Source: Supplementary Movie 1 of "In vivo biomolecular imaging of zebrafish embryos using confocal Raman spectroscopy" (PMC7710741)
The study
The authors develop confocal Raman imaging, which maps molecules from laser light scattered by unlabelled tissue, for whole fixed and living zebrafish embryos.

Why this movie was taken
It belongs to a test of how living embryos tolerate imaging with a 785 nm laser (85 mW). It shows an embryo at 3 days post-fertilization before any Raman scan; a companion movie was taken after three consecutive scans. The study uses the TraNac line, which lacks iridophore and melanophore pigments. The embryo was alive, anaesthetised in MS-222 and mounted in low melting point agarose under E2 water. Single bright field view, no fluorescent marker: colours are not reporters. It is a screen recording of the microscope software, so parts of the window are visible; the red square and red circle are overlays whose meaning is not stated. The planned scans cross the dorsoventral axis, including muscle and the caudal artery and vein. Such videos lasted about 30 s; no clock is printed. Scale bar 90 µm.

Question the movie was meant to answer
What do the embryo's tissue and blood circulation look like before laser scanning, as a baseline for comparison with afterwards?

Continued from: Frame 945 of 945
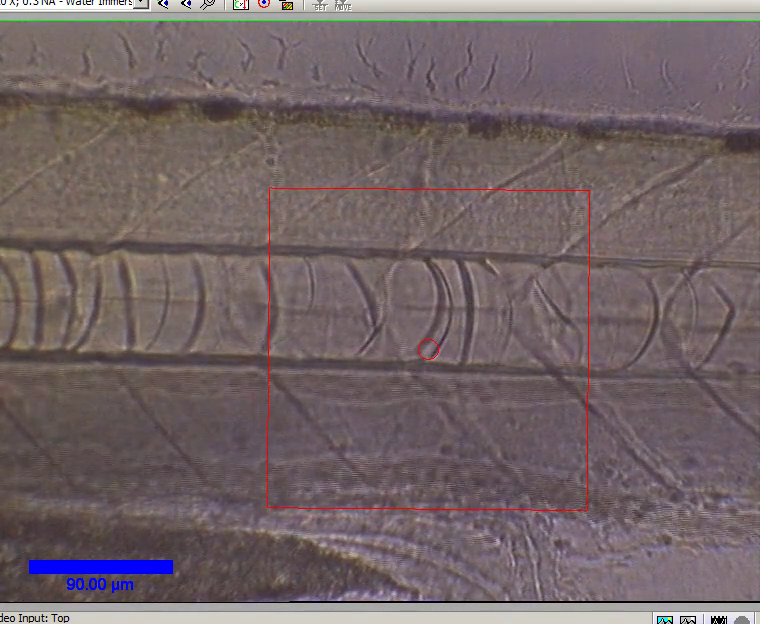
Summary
The heart drives red cells tailward through the artery beneath the notochord and headward through the vein above the yolk extension, and small vessels link the two across each muscle segment. Because each frame holds two half-images about 20 ms apart, moving cells reveal direction and speed. If playback is real time, the heart beats at a steady 2.76 per second (about 166 per minute). Arterial cells swing between about 0.2 and 0.6 mm/s with each beat, while venous cells stay near 0.37 to 0.5 mm/s.

In one intersegmental vessel, cells rise from the artery at about 0.37 mm/s, turn headward along the dorsal vessel and descend the next one at about 0.12 mm/s toward the vein. Two more tailward vessels also drain ventrally. A nearly empty vessel headward carried one conspicuous red cell, which turned in at about 3 s, crept down at 15 to 35 µm/s and left the dorsal muscle by 6.5 s. Short plasma gaps passed through the others, for example at 9–10.5 s and 24–26 s. A gut vessel carried cells tailward along the hindgut to the vein. Vacuolated notochord cells stayed distended and the muscle quiet, as expected under MS-222.

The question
Before scanning, the embryo has clear muscle with sharp septa, distended notochord cells within an unbroken sheath, and no visible twitching or swelling. Circulation is pulsed, continuous and unchanged in rate and speed over about 31 s.

The movie answers the baseline question well. Tissue structure is clear in every frame, including 1 and 945, and flow direction, speed and heart rate can be measured from the moving cells (for example frames 1–29, 171–289 and 873–945). Speeds are averages over many cells and depend on real-time playback. Laser tolerance needs the companion movie: that embryo also shows sustained flow, at about 3.5 beats per second, but its view differs and whether it is the same embryo is unclear, so the two rates should not be read as a laser effect.

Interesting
One intersegmental vessel is almost empty of red cells beside well-filled neighbours. It could be narrower, incompletely connected, or robbed of cells where it branches. The difference is certain, the cause not. A vessel-lumen reporter with labelled red cells would separate these.

Round bodies beside the first intersegmental vessel and between artery and vein stay fixed while blood streams past. The first can be mistaken for a red cell that stalls repeatedly. They could be blood-forming, stromal, perivascular or adherent white cells. Their stillness is certain, their identity not. Reporters such as cd41 (blood stem cells) or mpeg1 (macrophages), with a vessel reporter and longer imaging, would tell.

Dark, tinted patches persist along the dorsal edge although this line lacks two pigment cell types. They may be xanthophores, whose pigments could add Raman or fluorescence background, or simply thick, out-of-focus skin. Confidence is low. Xanthophore autofluorescence or csf1ra mutants, which lack most xanthophores, would test this.

